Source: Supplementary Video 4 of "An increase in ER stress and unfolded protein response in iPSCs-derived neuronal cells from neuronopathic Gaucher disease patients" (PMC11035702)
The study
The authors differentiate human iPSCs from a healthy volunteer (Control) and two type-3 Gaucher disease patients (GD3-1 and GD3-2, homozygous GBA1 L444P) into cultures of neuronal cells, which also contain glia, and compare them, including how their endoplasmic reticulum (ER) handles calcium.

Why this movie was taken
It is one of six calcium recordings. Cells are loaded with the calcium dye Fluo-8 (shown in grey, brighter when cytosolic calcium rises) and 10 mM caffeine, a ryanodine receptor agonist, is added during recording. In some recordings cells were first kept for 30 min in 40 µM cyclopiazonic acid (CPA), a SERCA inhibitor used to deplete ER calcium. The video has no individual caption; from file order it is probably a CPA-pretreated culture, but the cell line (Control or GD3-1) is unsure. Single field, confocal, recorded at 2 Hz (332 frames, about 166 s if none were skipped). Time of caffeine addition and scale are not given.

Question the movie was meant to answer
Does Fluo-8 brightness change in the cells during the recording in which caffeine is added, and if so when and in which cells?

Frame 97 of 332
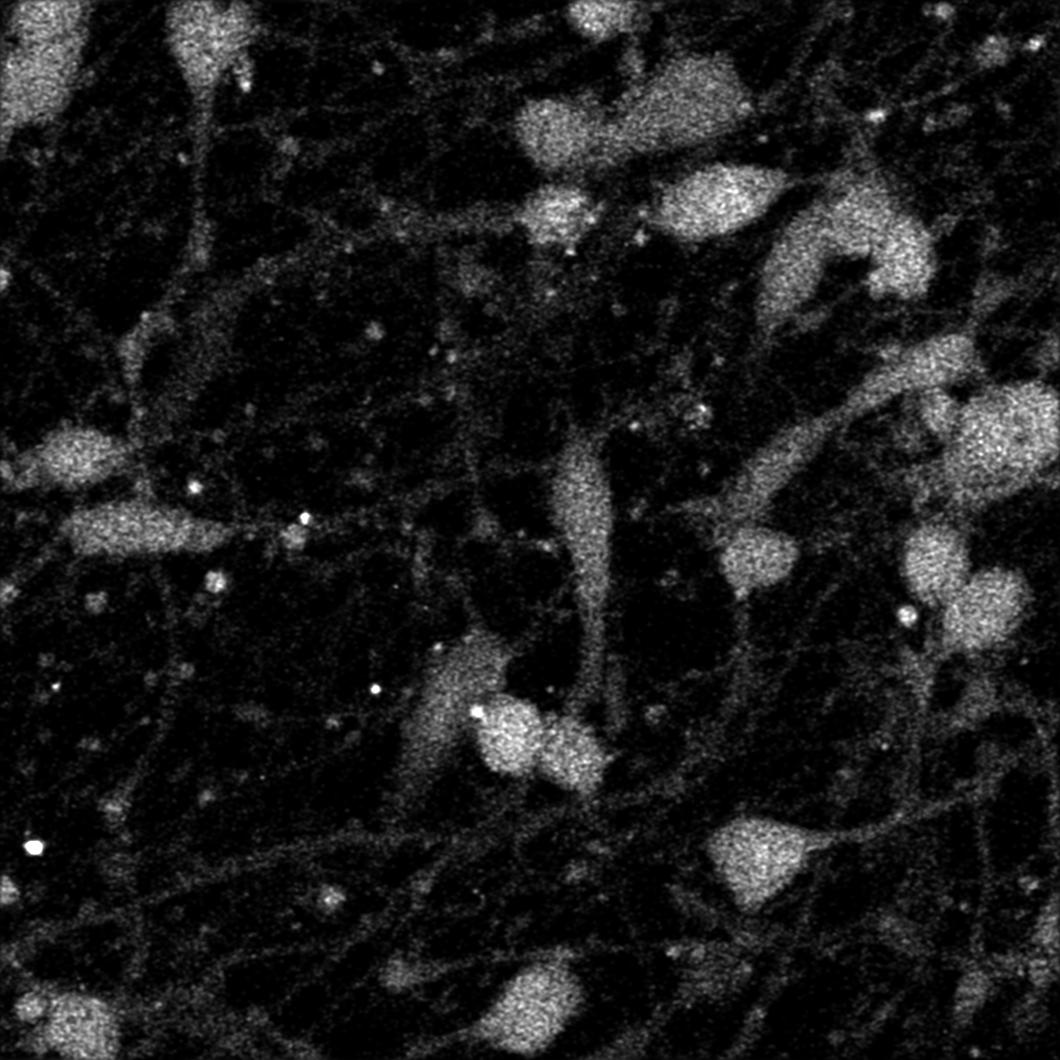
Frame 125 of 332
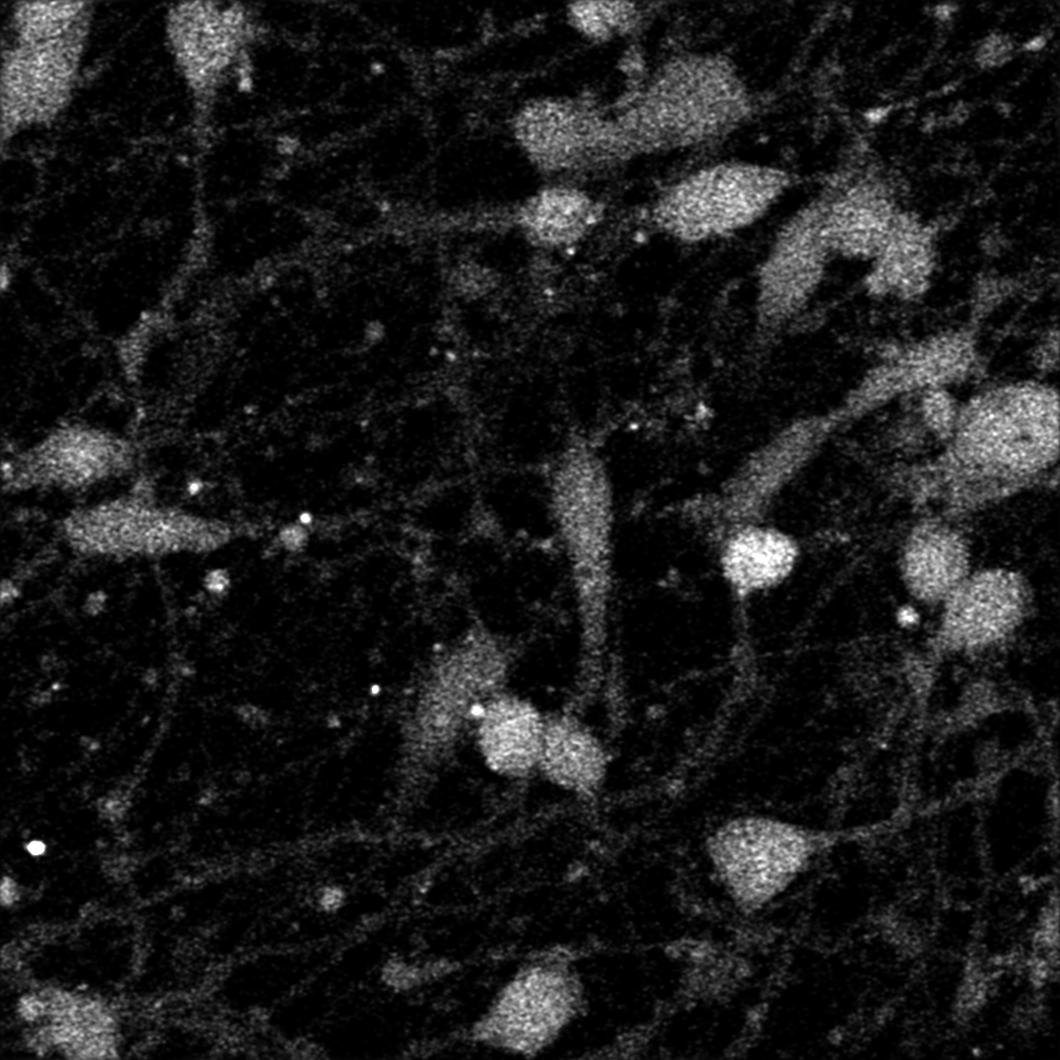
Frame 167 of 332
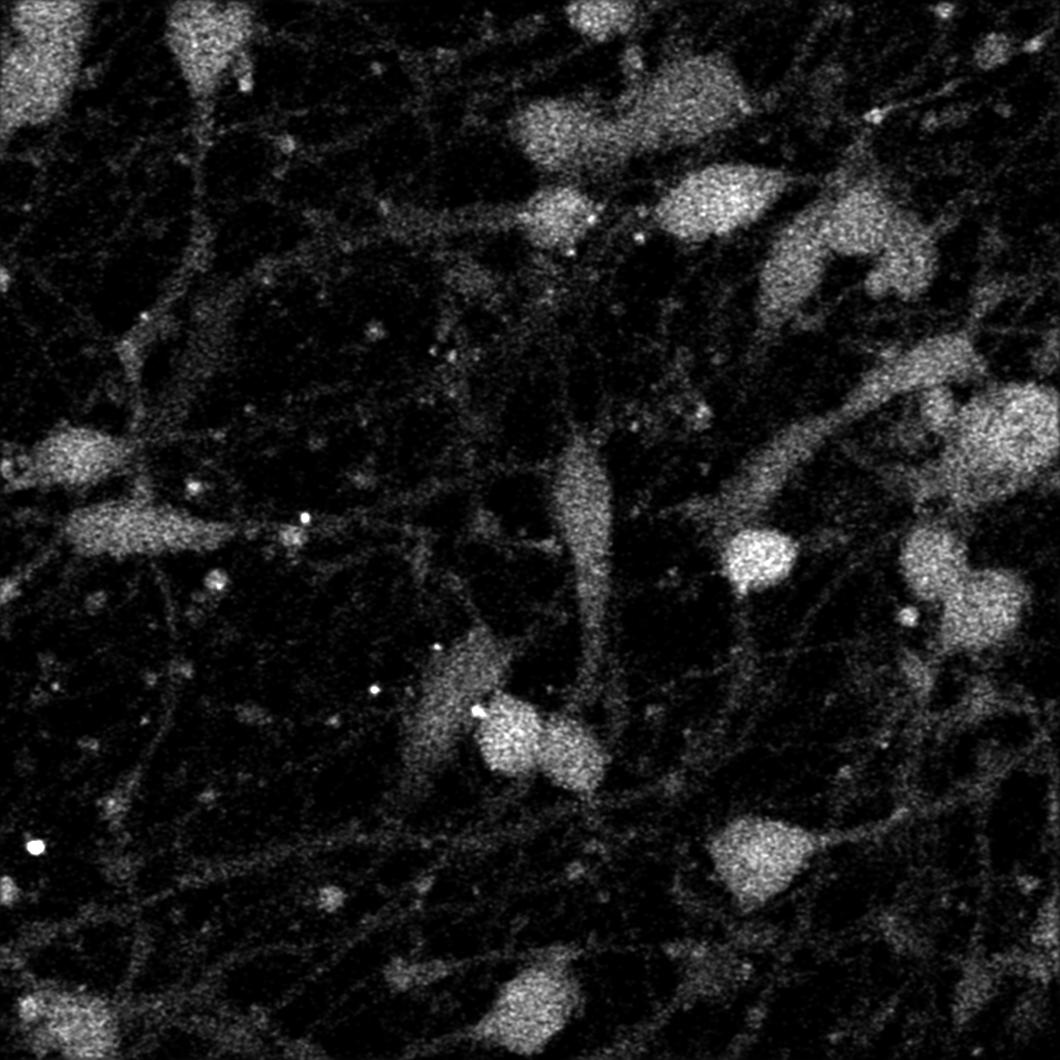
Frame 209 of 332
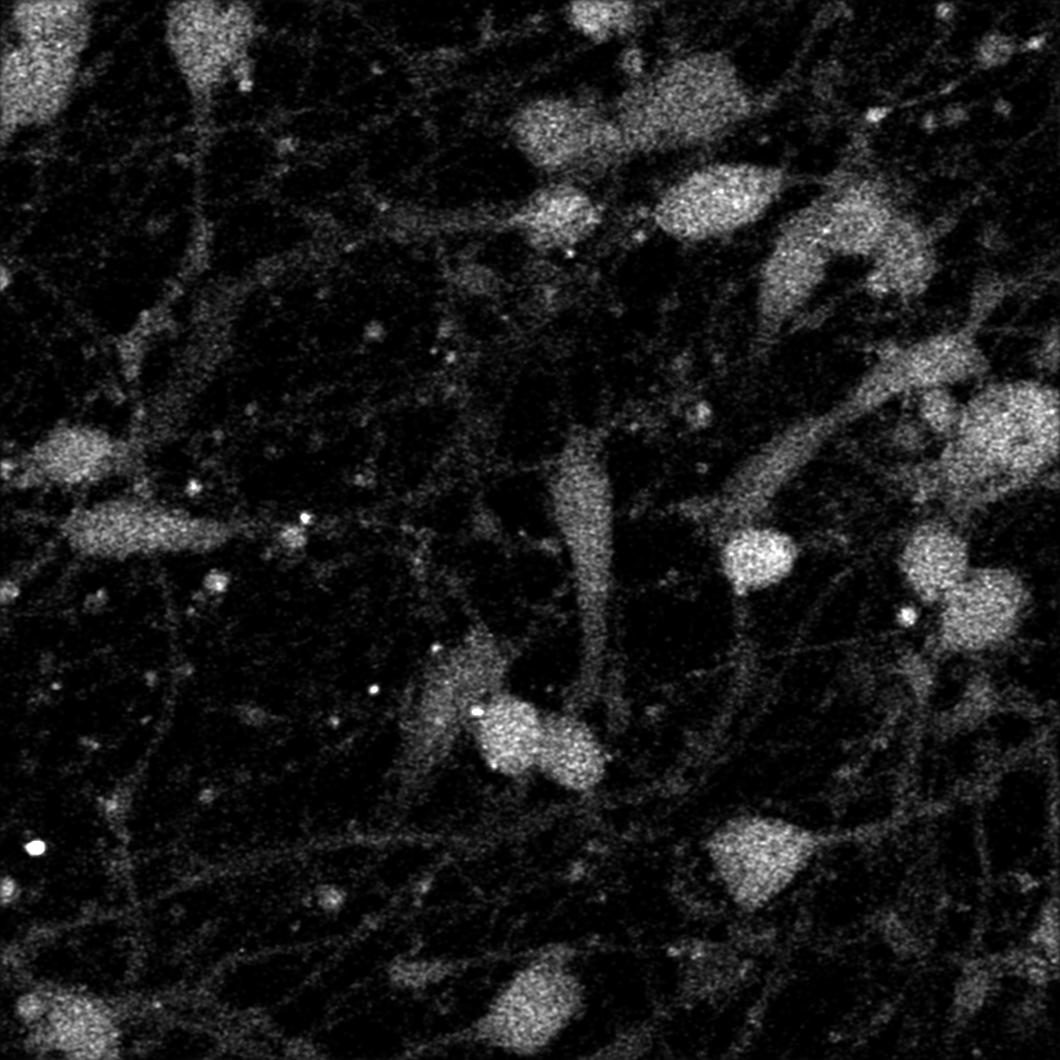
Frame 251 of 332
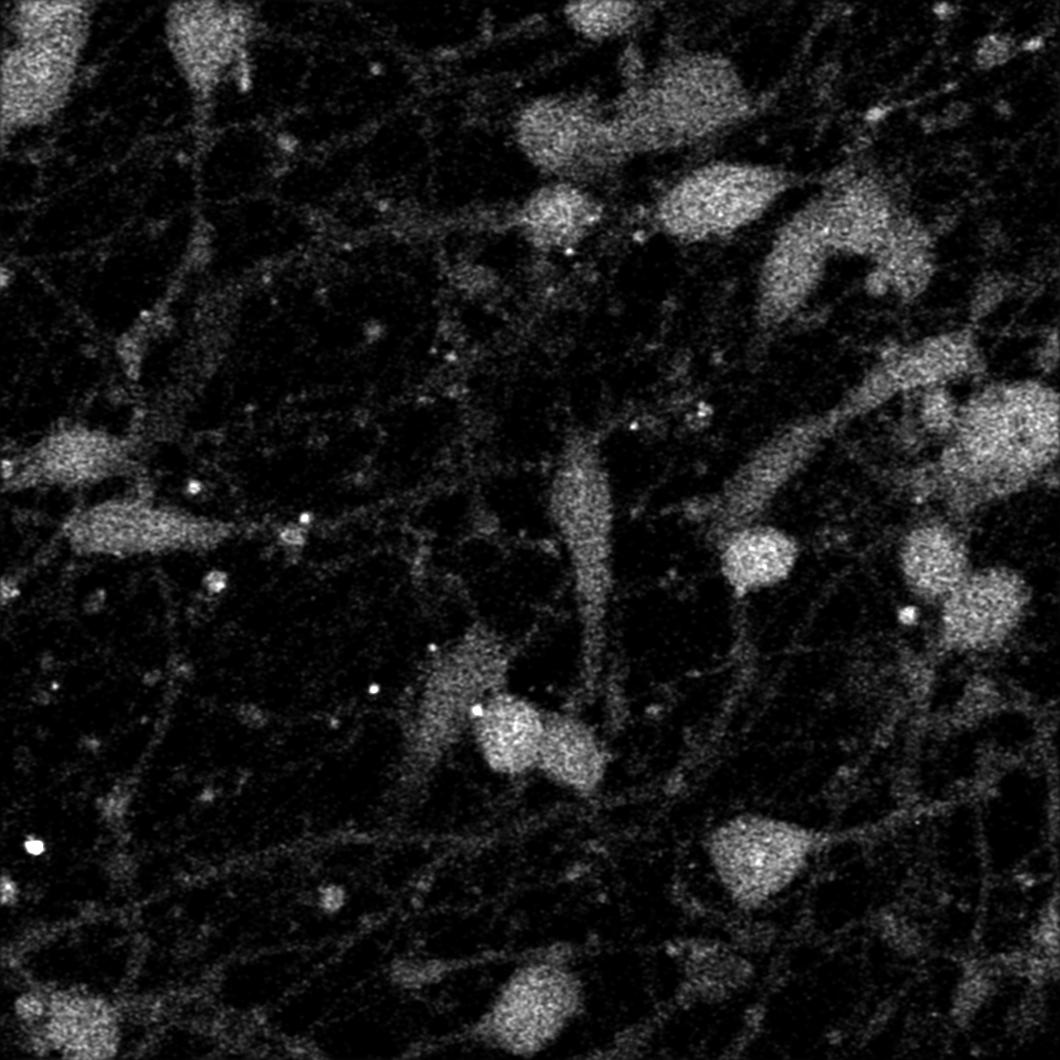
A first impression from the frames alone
A small soma builds calcium gradually and is still elevated about 100 s after its peak. The soma is at baseline in frame 86, clearly brighter in 105, brightest from about 123 to 142, and still above its starting level in 332 although its outline is unchanged. Notes give about 70% above start at the peak and about 30% at the end. A gradual rise, a plateau and a very slow decay do not suit a single spike. Sustained influx, store-operated entry after store depletion, poor clearance with SERCA blocked, or early loss of calcium control in a stressed cell are all possible. It is unusual because nearly every other cell under the same conditions stays flat.

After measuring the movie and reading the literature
One cell's slow calcium rise despite emptied stores
In one Gaucher patient culture whose internal calcium stores were meant to be emptied, 2 of 25 cells still produced a clear calcium rise, one of them late and long-lasting, and its slow fading is within the range of cells from the same patient line that did not get the store-emptying drug; the cause was not tested.

What cannot be decided comes first: there is no calcium-free, channel-block, no-caffeine or viability test and only about 5 s of baseline, so the cause of this rise is untested, and it is one cell in one field.

The observation itself is real. The soma near (760, 557) is flat until about frame 85-90, peaks at frame 134 at 1.96 times baseline after bleach correction, and ends near 1.4-1.5 times (1.2-1.3 raw). The touching spindle cell stays at 1.00 +/- 0.03, and drift is about a pixel. In this field 2 of 25 cells rise by more than 0.5; the two other CPA movies give 0 of 34, and the three movies without CPA 41 of 71. CPA therefore works in most cells, with two exceptions here.

The field is the GD3-1, CPA-pretreated panel of Figure 4b. Caffeine arrives near frame 12, so this cell starts some 35-40 s later at 2 Hz; the figure's scale bar implies a shorter movie, so times in seconds are uncertain by about a quarter.

Slow decay was the suggested sign of blocked calcium removal. It is not specific to CPA: on unclipped rim pixels this cell keeps 52% of its raw rise after 100 frames, and 5 of 13 cells of the same line without CPA keep more; changing the pixel window gives 4-6 of 12-13. The second responder in the same CPA dish decays fast. Several measurements weaken the 'ordinary' reading: this cell is slower than the same-line median of 44%, than all 5 Control cells, and than 23 of 24 GD3-2 cells. Its late start has matches only in Control (4 of 6 responders at or after frame 90), none among 15 GD3-1 or 24 GD3-2 responders without CPA.

The likeliest account, at about 45%, is a store left incompletely emptied or partly refilled and released late. Spontaneous entry (25%) and store-operated entry (15%) remain open. Dying is unlikely: calcium falls steadily, and the paper finds no excess apoptosis at day 7, the imaging age. Neuron or glia is unknown.

The paper says CPA abolished release in all lines, plots two flat cells from this field and averages per replicate in Figure 4e; this soma is bright in the printed image but not traced. The papers opened describe related mechanisms, not this case. What is left as new is small: 2 of 25 cells are exceptions to an averaged claim, in one movie, with no demonstrated link to the disease.

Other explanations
1) Spontaneous or network-driven entry unrelated to caffeine (about 25%). For: late, isolated, no same-line no-CPA cell starts so late. Against: single event, no field-wide activity. Untestable with a baseline of about 5 s. 2) Store-operated or other sustained entry (about 15%). For: depleted stores, smooth rise (10-90% about 14 s), slow decline slower than the same-line median. Against: 30 min CPA came first, so entry should not begin abruptly in 1 of 25 cells. Untested. 3) Poor removal with SERCA blocked as main cause of the slow shape (about 10%). For: slower than most no-CPA cells. Against: 5 of 13 same-line no-CPA cells are slower; the second CPA responder is fast (n=2 in all). 4) Stressed or dying cell (about 4%). For: GD3-1 has more apoptosis at days 10 and 14 (Fig 6c). Against: no difference at day 7, the stated imaging age; calcium falls steadily and outline and dye are kept. No viability dye. 5) Focus, drift or display artefact (<1%): neighbour flat, drift about 1 px.

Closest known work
Nearest: PMC11035702 (source paper, passages and Fig 4 opened): slow GD3-1 transients and a late Control transient without CPA are plotted. New here: only that 2 of 25 cells in the published CPA field respond, one late and slowly, which the paper does not mention. PMC7884642 (passages opened): store-operated entry in iPSC-derived Huntington neurons, deliberately evoked with thapsigargin; different disease, entry proven there and not here. PMC4053414 (passages opened): caffeine responses are transient, sustained or oscillating by cell type and need refilling by entry; fish retinal neurons. PMC4751977 (passages opened): larger ER release in GBA1 fibroblasts, cites enhanced caffeine responses in L444P iPSC neurons; no single CPA-resistant cells. PMC4785612, PMC4509554 (search openings only): RyR leak or reversible SERCA block slows calcium decay in heart cells.

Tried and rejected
Whole-soma decay comparison: inflated by clipping, 54-83% of pixels in the slowest Video 3 cells; replaced by rim pixels and repeated with four pixel windows. Bleach correction uses this movie's curve for all movies, so a >0.15 threshold flags drift elsewhere (11/15 in Video 2) and was dropped in favour of >0.25 and >0.5. Automatic ROI mixed in the spindle's foot (1.61x). Low-amplitude cells gave meaningless fits and were excluded. Spread from process or spindle: process noisy (SD 7%) with at most a weak late rise, hillock flat or falling, spindle flat. Earlier statement that late onset is ordinary: narrowed, since it holds for Control (4 of 6) but for 0 of 15 same-line responders. No non-image file with a frame-rate header was found in the data folder.

